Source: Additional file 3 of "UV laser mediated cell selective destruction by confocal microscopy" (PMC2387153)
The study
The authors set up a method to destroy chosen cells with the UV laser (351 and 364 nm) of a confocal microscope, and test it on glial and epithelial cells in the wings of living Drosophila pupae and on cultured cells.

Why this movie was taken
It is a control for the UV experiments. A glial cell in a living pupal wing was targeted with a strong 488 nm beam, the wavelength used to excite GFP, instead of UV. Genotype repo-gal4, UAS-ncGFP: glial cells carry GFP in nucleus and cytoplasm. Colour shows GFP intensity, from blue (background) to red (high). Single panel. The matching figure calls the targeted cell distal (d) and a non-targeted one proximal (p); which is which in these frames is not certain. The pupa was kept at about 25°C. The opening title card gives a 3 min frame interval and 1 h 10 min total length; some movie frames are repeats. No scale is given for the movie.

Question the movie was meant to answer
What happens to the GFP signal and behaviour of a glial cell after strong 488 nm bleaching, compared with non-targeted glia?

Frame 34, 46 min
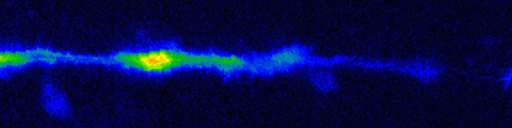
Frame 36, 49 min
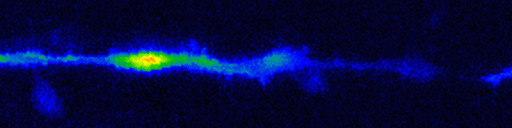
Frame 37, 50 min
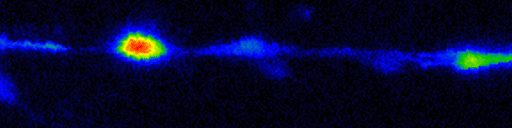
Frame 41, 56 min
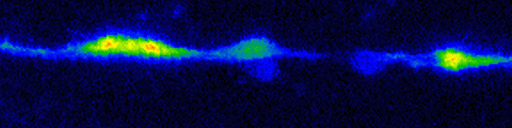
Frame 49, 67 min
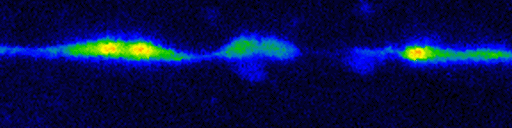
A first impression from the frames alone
Bleached cell body moves about one body length along the track as it rounds for division, against the field drift. Until 43 min the body keeps an almost fixed offset from the neighbouring patch on the side of the second cell, and at 45-48 min it moves a little farther that way. It then reverses: it closes on the patch from 50 to 57 min and sits slightly past it by 59-62 min, when two bodies appear. The shift is gradual over many images and opposes the shared drift, so drift alone does not explain it. The cell may pull its nucleus and cytoplasm along the presumed axon bundle toward one end before mitosis, or round up onto its firmest anchor. The notes mention part of this shift but not that it grows steadily and ends at division. It matters because such movement could be mistaken for migration and could set where daughters are placed. Caveats: the patch is an imperfect landmark, and the view changes near 50 min.

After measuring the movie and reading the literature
Wing glial cell shifts backwards before it divides
In one glial cell of a living fly wing, the body moved roughly 10 micrometres, apparently towards the wing tip and against the image drift, in the 20 minutes before it divided; with one cleanly measured division, a link to division is untested.

What cannot be tested comes first. Only one division can be measured cleanly, there is no axon or membrane marker, and no other movie opened contains a glial division. Whether division causes the shift, and what force moves the cell, are therefore untested.

The movie follows a chain of glial cells along a nerve in a living fly pupal wing. One cell (d in the paper) is bleached with blue light, regains GFP and divides. Before bleaching and for the next dozen images its body sits about 30 pixels to one side of a dim off-chain patch. From frame 37 to frame 44, when two daughters are seen, that offset runs from -27 to +6 pixels. A second patch gives +41 pixels. In raw pixels the body moves rightwards while both patches and the next glial cell move left. The whole-cell centroid and both body edges move too. This is about 9-11 um in about 21 min by the figure's scale and times. Wing glia normally migrate proximally, so the step is backwards if right is distal, as the figure's labels imply.

Several measurements go against the first reader's fuller story. The small proximal step just before is shared by unbleached cell 2. Between frames 36 and 37 regions jump unequally, so movement there is unsafe. The two patches drift apart by about 1 pixel per image. In the mild-UV movie an undivided glial cell moves about 12 um relative to its patch and back.

I tested how unusual the shift is. Over any 6-7 images before frame 36 this cell moved between -14 and +3 pixels against the same patch; its non-dividing neighbour c4 moved -5 to -26 after frame 37; the undivided cell in the mild-UV movie reached +30 pixels in 0 of 60 overlapping six-image windows. So the shift is unusually fast for the cells measured, but the windows overlap and the interval was picked after the event.

The simplest account is off-centre rounding: the proximal taper withdraws and the body gathers on its distal side. Pushing or pulling by neighbours, or chance motility, remain open. Cell 2's division falls on the discontinuity, so it neither supports nor refutes.

The paper says only that bleached cells divide and migrate like others; its Figure 2a shows the changed position without remark. The nearest paper opened describes mitotic somal translocation in human outer radial glia. The same group's earlier wing-glia papers were not available. I judge this a real but modest observation in one cell.

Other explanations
1. Ordinary back-and-forth soma motility that happened to precede division (about 28%). FOR: S4 p goes from -46 to about 0 px relative to its patch over frames 10-45, then to -49 by frame 81, with no division. AGAINST: that is slower (0 of 60 six-image windows reach +30 px), during its first half mainly the patch moves, and it rests on one patch beside a UV-hit cell.

2. Neighbour effect: cell 2 rounding, dividing and re-spreading pushes c3, or contact with c4's front pulls it (about 12%). FOR: the clean phase begins as cell 2 divides, and the c4-c3 gap closes from 222 to 175 px. AGAINST: cell 2's daughter midpoint barely moves relative to A. Cannot be excluded.

3. Landmark or plane parallax (about 5% for frames 37-44; about 60% for the frame 36/37 jump). FOR: unequal jump, A-B drift of 1.2 px per image. AGAINST: A, B, c4 and cell 2 agree in sign and c3 moves rightwards in raw pixels.

4. GFP recovery or redistribution shifting the apparent centre (about 5%). FOR: signal rises (mass 3349 to 5075). AGAINST: both edges move, and the rounded body and daughters are visibly over patch A.

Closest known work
Nearest opened: PMC7467727 (passages): human outer radial glia undergo mitotic somal translocation ('jump and divide'), the body moving rapidly along the basal process before mitosis. Same: an elongated glial-type cell whose soma shifts along its long axis just before dividing. Different: human cortical progenitor with one long fibre; here a fly nerve glial cell in a chain. Left as new: only this single instance in a fly wing glial cell and its direction against normal migration.
PMC5114015 (opened, passages): fly wing glia migrate proximally along the nerve; the passages read do not describe soma position at division.
PMC5042436 (opened, passages): live fly retinal basal glia; divisions recorded, daughters disperse, some glia migrate backwards; no pre-mitotic displacement in the passages read.
PMC4910015 (search abstract only): edge retraction during mitotic rounding correlates with the spindle axis in culture.
PMC7342018 (search abstract only): nuclei migrate apically before mitosis in fly wing disc epithelium.
Aigouy et al. 2004 (Development) and 2008 (J Neurosci), same group's wing glia time-lapse, cited in PMC5114015, were not found in my searches and not read; they may describe this.

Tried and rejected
Automatic windowed centroids for A and B jumped onto brighter neighbours; replaced by strip-profile tracking checked by overlay. Patch C leaves the field after frame 36. Half-maximum midpoints of cell 2 were noisy; its peak was used before division and frame 38 (one daughter only) discarded. No claim rests on the frame 36/37 step. The S4 right-hand landmark is valid only late, so early S4 values rest on one patch; the S4 track was checked by overlay. Pure proximal-side retraction rejected: the distal edge also moves. My first report leaned on S4 as showing similar motion without division; the rate test shows it is similar in total size but slower, so it weakens rather than removes the link.

